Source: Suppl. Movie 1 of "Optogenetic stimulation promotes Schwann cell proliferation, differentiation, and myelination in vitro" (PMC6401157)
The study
The authors put CatCh, a calcium-permeable light-gated channel (channelrhodopsin variant, EYFP-tagged), into cultured mouse Schwann cells, the glia of peripheral nerves, and test what blue-light stimulation does to them.

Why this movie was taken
It is part of the calcium imaging of Schwann cells grown without neurons. Cells are loaded with the calcium dye Oregon Green 488 BAPTA-1 AM (shown in grey, brighter when calcium rises) and imaged by confocal microscopy. Six labelled panels. Top row: OS (transfected, with light), Ctrl (not transfected, no light), Onlystim (not transfected, with light). Bottom row: Transf. (transfected, no light), Mibefradil and Nifedipine (transfected, with light, plus a T-type or an L-type voltage-gated calcium channel blocker, respectively). The methods give one image per second for 5 min, with light pulsed as 10 s on, 50 s off; no clock is printed, so the movie's playback timing is unsure. Scale bar (yellow) 50 µm.

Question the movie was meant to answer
Does the calcium signal in the cells change over time in each condition, and do the six conditions differ?

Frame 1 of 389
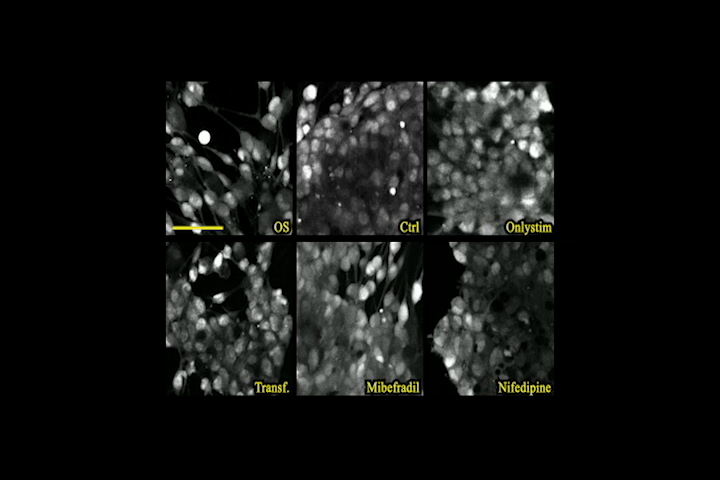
Schwann cells hold resting cytosolic calcium very low by pumping it out of the cell and into the endoplasmic reticulum, so even a brief opening of membrane channels can raise it sharply. CatCh provides such an opening: blue light lets in calcium and other cations, and the resulting depolarisation could recruit the cells' own voltage-gated channels. Mibefradil and nifedipine ask whether T-type or L-type channels carry part of that response, while the other three panels separate it from the effects of light alone, CatCh alone, and spontaneous activity.

At this starting point, the cells are probably near baseline, although one frame cannot show whether calcium is steady or whether a light pulse has begun. In OS, spindle-shaped cells extend thin processes to one another, the bipolar form typical of cultured Schwann cells; most cells in the other panels are packed into sheets or clusters, with some elongated cells at the edges. Every condition already contains dim and bright neighbours. Because Oregon Green BAPTA-1 is a single-wavelength dye, that spread may reflect dye loading, cell thickness or CatCh's EYFP as much as calcium, so each cell must be judged against its own later signal. The intensely bright, smooth sphere in OS, which lacks processes, is probably a rounded, dying cell.

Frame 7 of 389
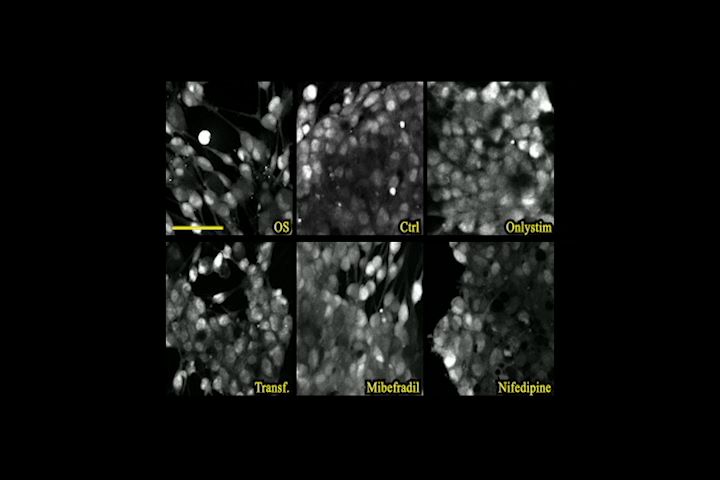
Most Schwann cells hold their calcium steady over these few frames, with no synchronous rise in OS or in the stimulated cultures given blockers. Either the first light pulse has not begun, or any early response is too small to see here. In mibefradil a few cells dim by about a tenth, so some cells there are not perfectly quiet.

One cell on the lower part of the bulging free edge of the nifedipine cluster brightens, by about a fifth where its signal is not already at the top of the scale, while its neighbours stay level, probably a local calcium rise. It could come from CatCh, from store release or from a channel nifedipine does not block; a single cell cannot distinguish these or show that light caused it.

The rounded cell in OS also changes: its smooth outline gains a notch on one side, and a faint haze appears in the cell-free space beside it, densest next to the notch. This fits a failing membrane that blebs or ruptures and leaks dye, supporting the idea that it is dying. Its signal should not be counted as a CatCh response.

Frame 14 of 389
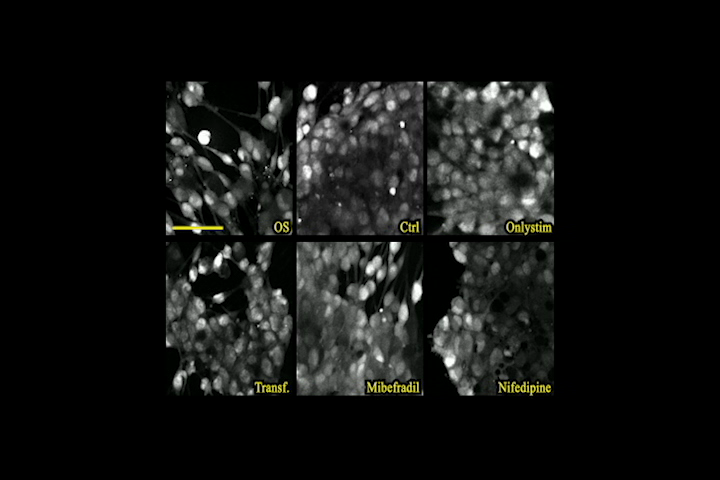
A single Schwann cell in OS now raises its calcium sharply. This spindle-shaped cell, whose process reaches to the dying sphere, is steady at first, then brightens by well over half through both soma and process between one image and the next, without changing shape. So abrupt a rise fits calcium entering through channels or being released from stores, rather than slow dye uptake.

Its neighbours stay within a few percent of where they were, so this is not yet a population-wide response. CatCh could produce such a pattern if only this cell expresses enough channel. ATP leaking from the dying cell is at least as plausible: the dye haze shows that small molecules are escaping right beside this process, and primary Schwann cells answer micromolar ATP with a calcium peak (PMC4876115). A spontaneous event is also possible.

In nifedipine, a second cell, further up the bulging free edge, brightens by about half while the first edge responder is already fading. L-type channels are therefore probably not essential for every such rise. A shared light pulse could explain the timing, but cells in separate recordings cannot establish that. The remaining four cultures show no clear single-cell rise.

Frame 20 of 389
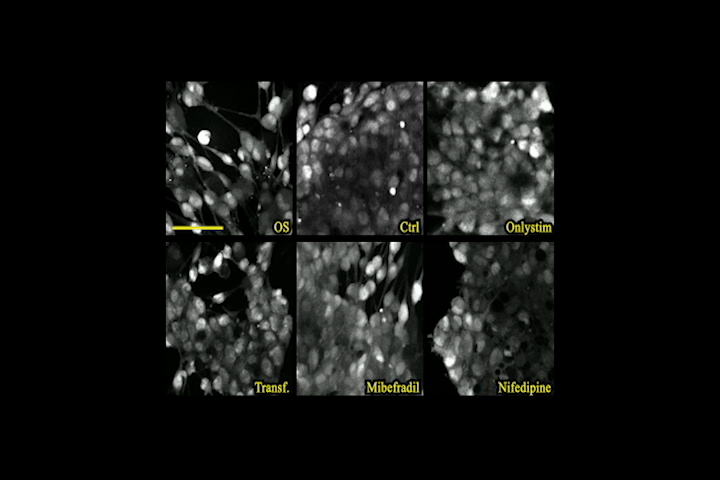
Several Schwann cells in OS now raise their calcium together. The spindle-shaped neighbour of the first responder brightens most among the somata, by about 40%, without changing shape. In the same step a small profile at the edge of the cell cluster across the gap rises by about half, and cells beside the dying sphere, in that cluster and in the far touching pair begin to brighten by a tenth to a fifth. The first cell stays bright, so its calcium rise outlasts its fast onset.

This is the start of a multicellular response, still largest close to the dying cell. Opening of CatCh by shared light could produce it, with expression setting the size, but the first cell rose one image ahead of the rest. That lead, and the continuing dye leak from the sphere, whose notch has deepened, fit ATP or another small molecule spreading outward at least as well. A signal passed between touching cells is also possible. Cells in the lower network hardly change.

In nifedipine, the second edge responder is already losing its gain, so its calcium is being cleared. The other cultures show no comparable multicellular rise.

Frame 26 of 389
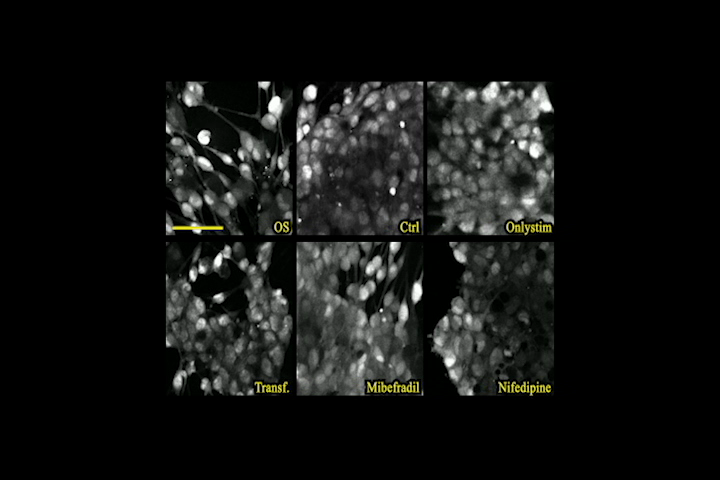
The calcium response in OS keeps spreading to cells further from the dying sphere. One of a touching pair at the far side of the cell-free gap brightens strongly between one image and the next, and the partner pressed against it more modestly. Cells lying between this pair and the sphere rise as well: two in the cluster across the gap and one in the network below it each gain 15 to 20%, and the second responder climbs further. The first responder stays at its plateau.

The pair lies about 70 µm from the sphere, against 25 to 30 µm for the first two responders. Nearer cells rising earlier and farther cells later is what a diffusing or relayed signal from the dying cell would produce; uneven CatCh expression with cell-specific delays, probably through store release, could still mimic it.

The unlit cultures are not silent. A cell at the upper margin of Ctrl brightens by about a fifth, and a cell bordering the gap in Transf. by about a quarter, so isolated rises need no light. The second nifedipine responder has lost more than half its gain.

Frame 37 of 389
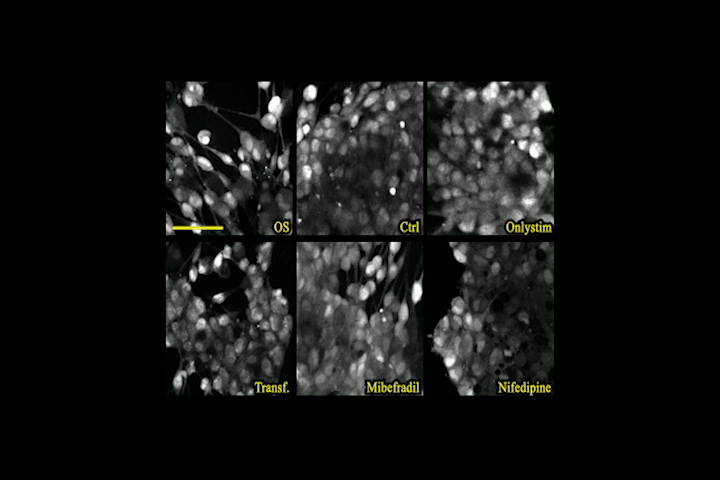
The OS response reaches its peak and then begins to turn. The cell in the network below the gap, mainly on one side of its soma, and the weaker partner of the touching pair complete slow rises to nearly half above their starting levels about midway through the interval. By the last frames no further OS cell is recruited and several responders, including the second one, have started to dim, so clearance is beginning to win over supply.

The responders cluster around the gap and the dying sphere, while most of the lower network hardly changes. The dying cell loses signal progressively from one lobe while a brighter core remains, consistent with continuing dye loss.

Single cells outside OS also respond. The cell at the upper margin of Ctrl climbs to between 40 and 50% above its start, in a culture with neither CatCh nor light. One cell in Onlystim brightens by about a quarter late in the interval within an otherwise steady sheet. Isolated events in OS therefore cannot be credited to CatCh one by one; what sets OS apart is how many neighbouring cells rise together. The earlier nifedipine responders are almost back to baseline.

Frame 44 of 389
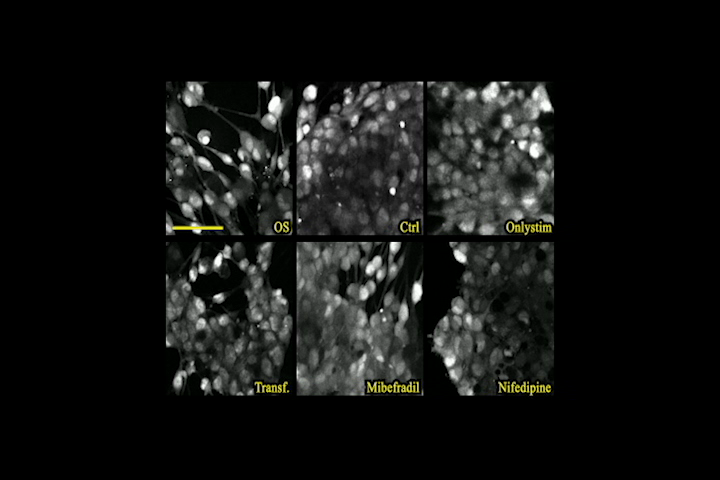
Single Schwann cells in both blocker-treated cultures now raise their calcium. In mibefradil, a cell at the margin of the packed sheet brightens by nearly a fifth, but it has already risen and fallen before, as have several others in this sheet. These are small fluctuations rather than a first response; spontaneous oscillation, focus changes or the drug could underlie them, since micromolar mibefradil can itself release stored calcium (PMC8607413). In nifedipine, a cell at the upper free edge of the sheet, well away from the earlier responders, rises from a steady baseline by about a quarter. L-type channels therefore seem dispensable for such a rise, assuming the drug blocks fully, while the mibefradil cell says little about T-type channels.

OS recruits no clear new cell, and its responders keep fading, so pumps now remove calcium faster than it is supplied. The Onlystim cell has also partly faded. In Transf., a cell bordering the gap, on the opposite side from the earlier one, begins to brighten without light. Ctrl shows no new event.

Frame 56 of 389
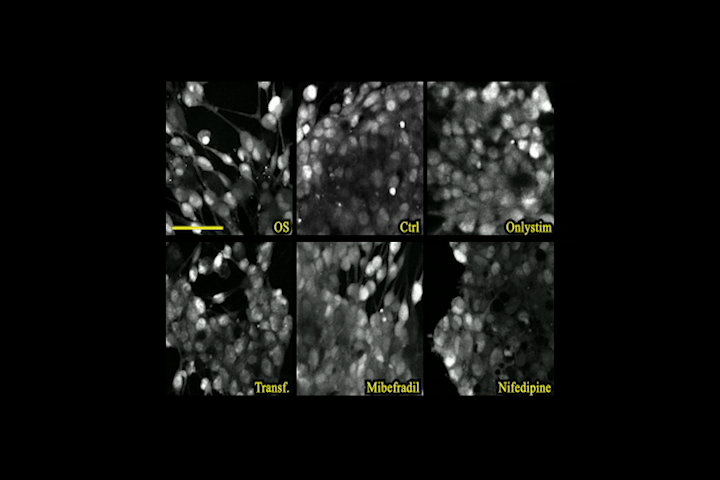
The OS Schwann cells are clearing their calcium. The responders, on average about 30% above their starting level at the beginning of the interval, are down to about 18% by its end, while neighbours that never responded lose only a percent or so. Bleaching or a focus change would dim both alike, so this is mostly a real fall in calcium. It is far slower than the onsets. CatCh current decays within tens of milliseconds after light-off (PMC5074463), so the long tail probably reflects store release, store-operated entry or slow extrusion rather than an open channel.

In Transf., the cell bordering the cell-free gap that had begun to brighten now climbs to about a third above its start and stays there. This is one of the clearest rises outside OS, and it happens in an unlit culture, so CatCh-bearing cells can raise calcium without the stimulus.

The upper-edge cell in nifedipine stays raised, though its two earlier neighbours along the edge are nearly back to baseline. The mibefradil margin cell drops back at once, and the Onlystim cell keeps fading.

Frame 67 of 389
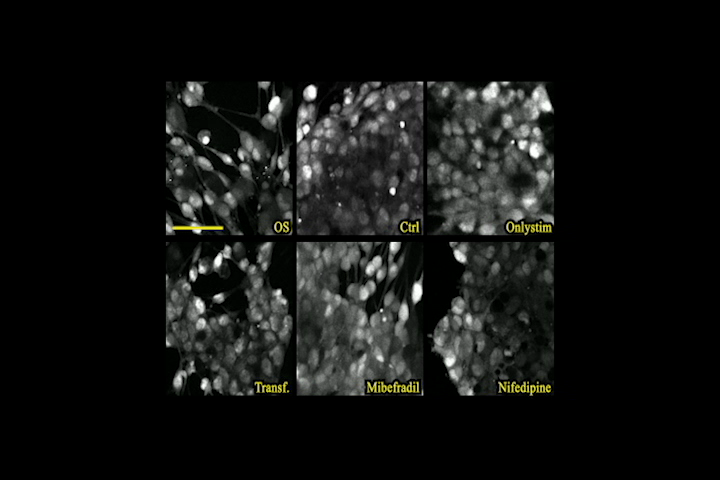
The Schwann cells make no strong new calcium response in this interval, and the OS responders go on returning toward baseline. Their average gain halves again, from about 18% to 8%, and the strongest of the far pair is almost back to its starting level. Non-responding cells in the same field lose only about 2%, so a little bleaching may contribute, but the decline is mainly calcium clearance. The first responder is the slowest, still more than 40% above its start, so clearance differs from cell to cell.

The fall is smooth, with no second rise on the way down. Repeated light pulses that each opened CatCh strongly should have re-raised at least some of these cells, unless their stores are spent or brief rises fall between the images.

The upper-edge cell in nifedipine also fades slowly. The Transf. cell beside the gap keeps its full gain, about a third above its start, so in that cell supply still balances extrusion. Ctrl and Onlystim show no new event, and mibefradil only its small fluctuations.

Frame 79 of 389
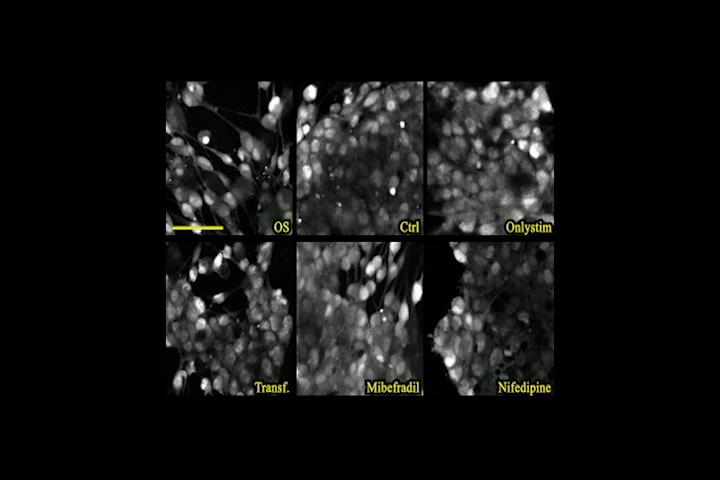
A fourth Schwann cell in nifedipine now raises its calcium. This cell, at the upper end of the bulging free edge, is only moderately bright at first, then brightens by about a quarter between one image and the next, most strongly on one side of its soma. The abrupt onset resembles the OS responses, so CatCh entry or store release probably suffices without L-type channels, if the drug blocks fully. The cells touching it stay level, which argues against a signal passing freely between neighbours. The first two edge responders have returned close to baseline and the upper-edge cell is fading, so nifedipine cells respond one at a time and then recover.

In OS the multicellular response is nearly over: its responders average only a few percent above their starting level, though the first one is still more than a third above its own. No new OS cell is recruited.

In mibefradil, a patch within the packed sheet dims by about a tenth while another cell brightens as much, part of the small fluctuations seen there throughout. Ctrl and Onlystim show no new event, and the Transf. cell by the gap stays raised. A lone rise still cannot reveal when light was on.

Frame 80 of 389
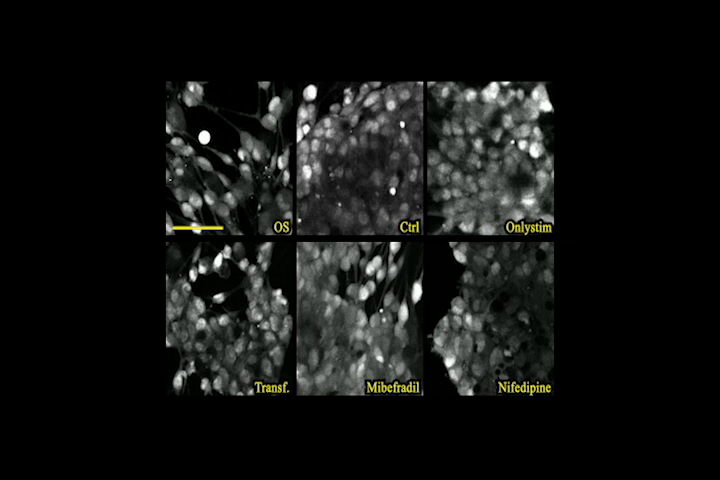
The Schwann cells do not produce this change: the recording has jumped back to its first image. The dying OS cell, reduced to a dim lobe and bright core, is a smooth, intensely bright sphere again in one step, which no ruptured cell could achieve, and raised cells in every culture return to their opening levels at the same moment. This is not synchronous calcium clearance.

The jump sets each culture's end beside its beginning. Most OS responders had ended within about 15% of where they began, so the large transient was almost completely cleared; the first responder and the upper cell of the far pair remained clearly raised. In nifedipine only the two latest responders, at the upper edge and the upper end of the bulge, ended well above their start. The Transf. cell by the gap was still raised by a third and the Ctrl margin cell by about a fifth, both without light.

The pass consists of only 13 different images, each held for five to seven frames. If they span the full 5 min, they lie about 23 to 25 s apart. Each 60 s light cycle is then sampled only two or three times, so onset speeds and 10 s pulses cannot be resolved.

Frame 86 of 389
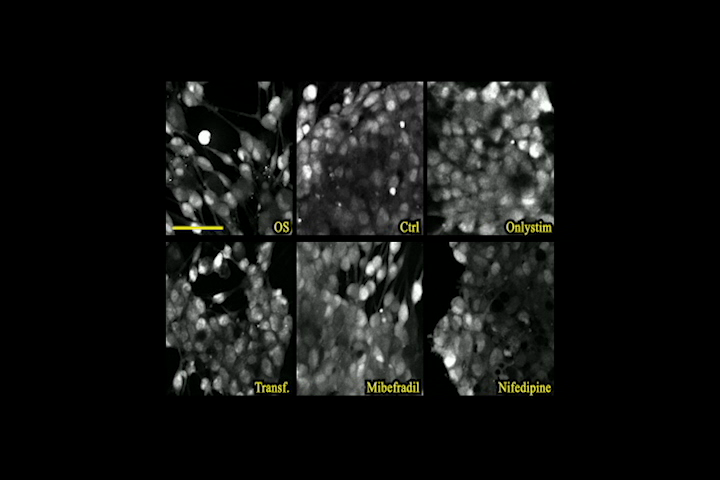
The dying Schwann cell in OS loses its membrane integrity again, and the same edge cell in nifedipine again raises its calcium. Both repeat the opening sequence: the sphere gains a notch as dye haze enters the cell-free space, and the nifedipine cell brightens in the same step. A cell cannot rupture twice in the same way, so this confirms that the recording is replaying; it is not a second response and adds no replicate.

The replay does help with order. The leak first shows one image before the first OS responder rises. If one pass lasts 5 min, the real delay could be anything from almost nothing to nearly 50 s. Small molecules like ATP should diffuse the few tens of micrometres between the cells in seconds, so a burst just before the response, or a leak that slowly builds up, both remain possible. In bone cells in culture, ATP spilled through an injured membrane raises calcium in neighbours through purinergic receptors (PMC6205812). The order here, leak first and neighbours second, is what that would require, but it does not prove it. The other cultures show no population-wide rise.

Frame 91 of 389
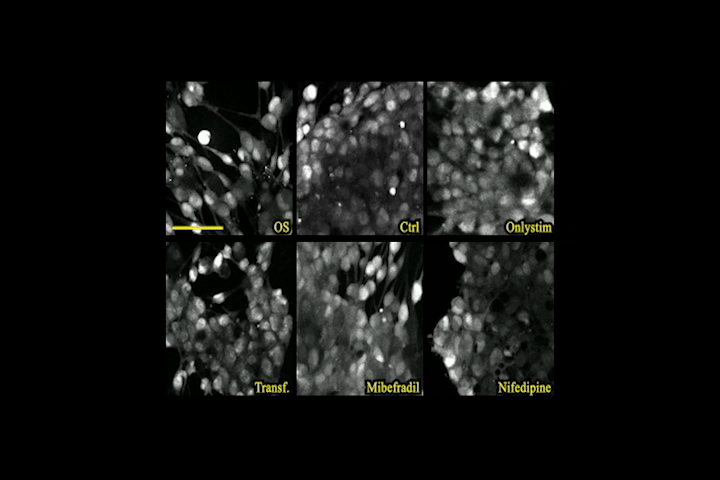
The first OS responder raises its calcium again in the replay, so this is the same event rather than a second response to light. Its soma and the process reaching to the dying sphere are steady, then brighten together between one image and the next. If one pass lasts 5 min, that step covers up to about 25 s, so the rise need not be fast, and channel entry and store release remain equally plausible.

The dying cell changes again at this step: its notch extends into a cleft across the sphere, and the dye haze spreads further into the gap as the responder brightens. A second membrane failure could release more ATP beside the process or disturb it mechanically. The order within the step cannot be resolved, and the coincidence may be chance.

In nifedipine, a second cell on the bulging free edge brightens while the first one fades. No dying cell is visible nearby, so a rise does not require one, and a shared light pulse remains possible. Most neighbours and the other four cultures hold steady.

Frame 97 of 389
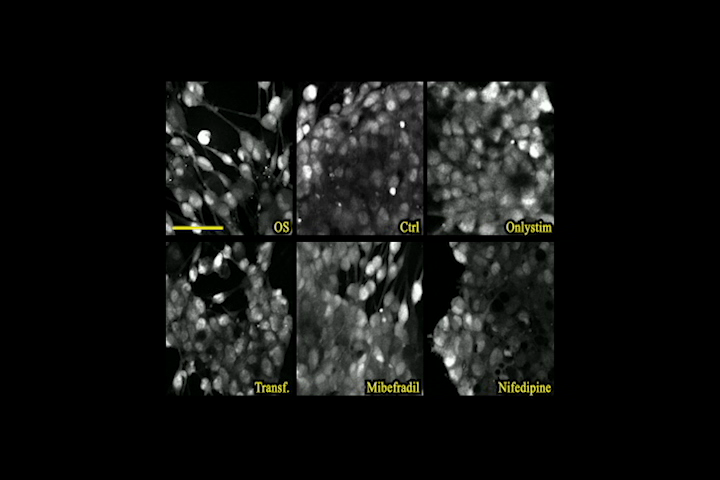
The second OS responder raises its calcium again in the replay, together with several neighbours, the same event seen near frame 20 of the first pass. This spindle-shaped cell starts level, then brightens by about 40% through its soma in one step, without changing shape. A small profile at the edge of the OS cluster across the gap, perhaps a process, rises by about half at the same time, and cells beside the sphere, in the cluster and in the far pair begin to brighten. The first responder stays bright.

The first cell leads the others by one image, about 25 s if one pass lasts 5 min, but the true gap could be much shorter or nearly twice as long. One light pulse followed by variable store release could therefore still account for both steps, and so could a signal spreading outward from the dying cell, whose notch deepens again. The profile's later course in the first pass, a return to baseline over several images, shows that the dye was not locked at saturation in at least that part of the culture.

The second nifedipine edge cell is already dimming, so its calcium is being cleared, and the other cultures show no comparable rise.

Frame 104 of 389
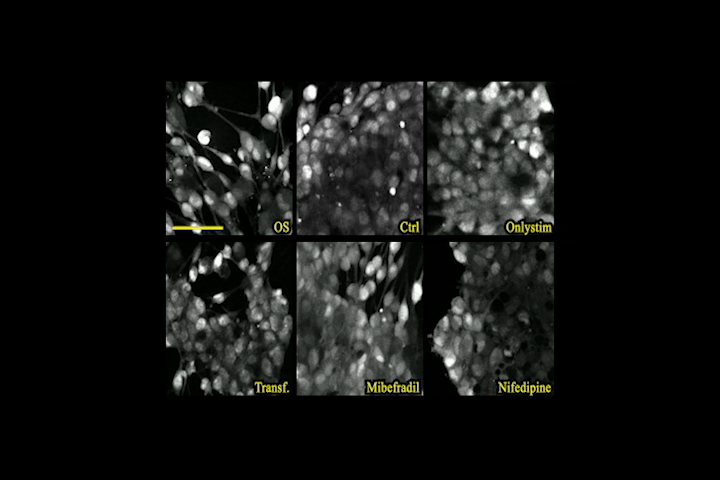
The OS response spreads to more Schwann cells, replaying the event near frame 26. One of the touching pair across the cell-free gap brightens strongly and its partner more modestly. In the same step, clear rises of 15 to 20% appear in two cells of the cluster across the gap and one in the network below it, and the second responder climbs further. The first responder stays bright.

A rise shared by separated cells could come from a light pulse opening CatCh, with uneven expression making some cells respond strongly and others barely. The spatial order fits less easily: across the OS cells that respond, those farther from the dying sphere tend to reach half their rise later, and the lower network largely stays out. A signal spreading from the dying cell would give that order directly. The unequal changes also argue against stray stimulation light or a uniform focus shift.

A cell at the upper margin of Ctrl brightens by about a fifth, and one bordering the gap in Transf. by about a quarter. Neither culture receives light, so single-cell rises at this point in the movie cannot all be light-driven, although only OS shows a multicellular one.

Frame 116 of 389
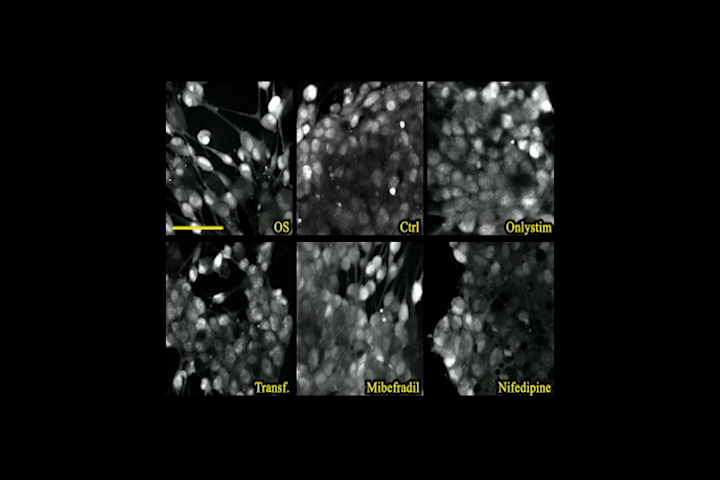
The OS response again reaches its peak and starts to fall, replaying the stretch near frame 37. The cell in the network below the cell-free gap completes its rise, mainly on one side of its soma; it had been climbing over the previous images, so this is the end of a slow rise rather than a sudden onset. The weaker partner of the touching pair does the same. By the last frames no OS cell is newly recruited and the second responder and several others are dimming.

From the first responder to this peak takes three images, about 75 s if one pass lasts 5 min. That is longer than a single 10 s pulse and has no visible steps at a 60 s rhythm, so the recruitment looks like one spreading, overlapping response, through delayed store release or a diffusing signal.

The dying cell dims steadily over one lobe rather than all at once, so it shows continuing leakage, not a new burst.

The Ctrl cell at the upper margin reaches 40 to 50% above its start, and the Onlystim cell brightens later by about a quarter, so isolated rises need neither CatCh nor, in Ctrl, light. In nifedipine the earlier responders keep fading.

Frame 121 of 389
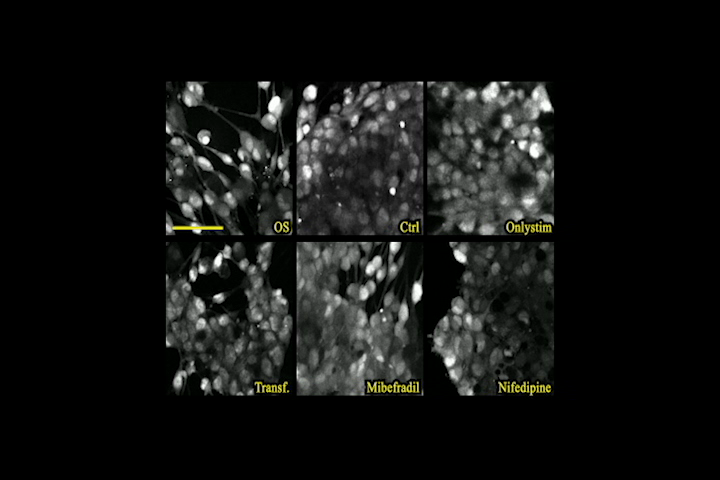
Single Schwann cells in both blocker-treated cultures raise their calcium again, replaying the pair of events seen near frame 44 and adding no replicate. The mibefradil cell, at the margin of the packed sheet, brightens by nearly a fifth but is one of several there that go up and down repeatedly, so it may be spontaneous. The upper free-edge cell in nifedipine rises by about a quarter from a steady baseline in the same step. Neither changes shape and the cells touching the nifedipine responder barely change, which fits cell-specific entry or store release better than a signal passing between neighbours.

If one pass lasts 5 min, these rises come three images, roughly 70 to 75 s, after the main spread in OS, give or take one image. That is too coarse to test for a 60 s pulse rhythm, and the separate recordings may not be aligned. OS recruits no cell now. Its responders are falling, so dye saturation does not hide a new rise in them.

In Transf., a cell bordering the gap begins to brighten without light. The Onlystim cell fades, and Ctrl shows no clear new rise.

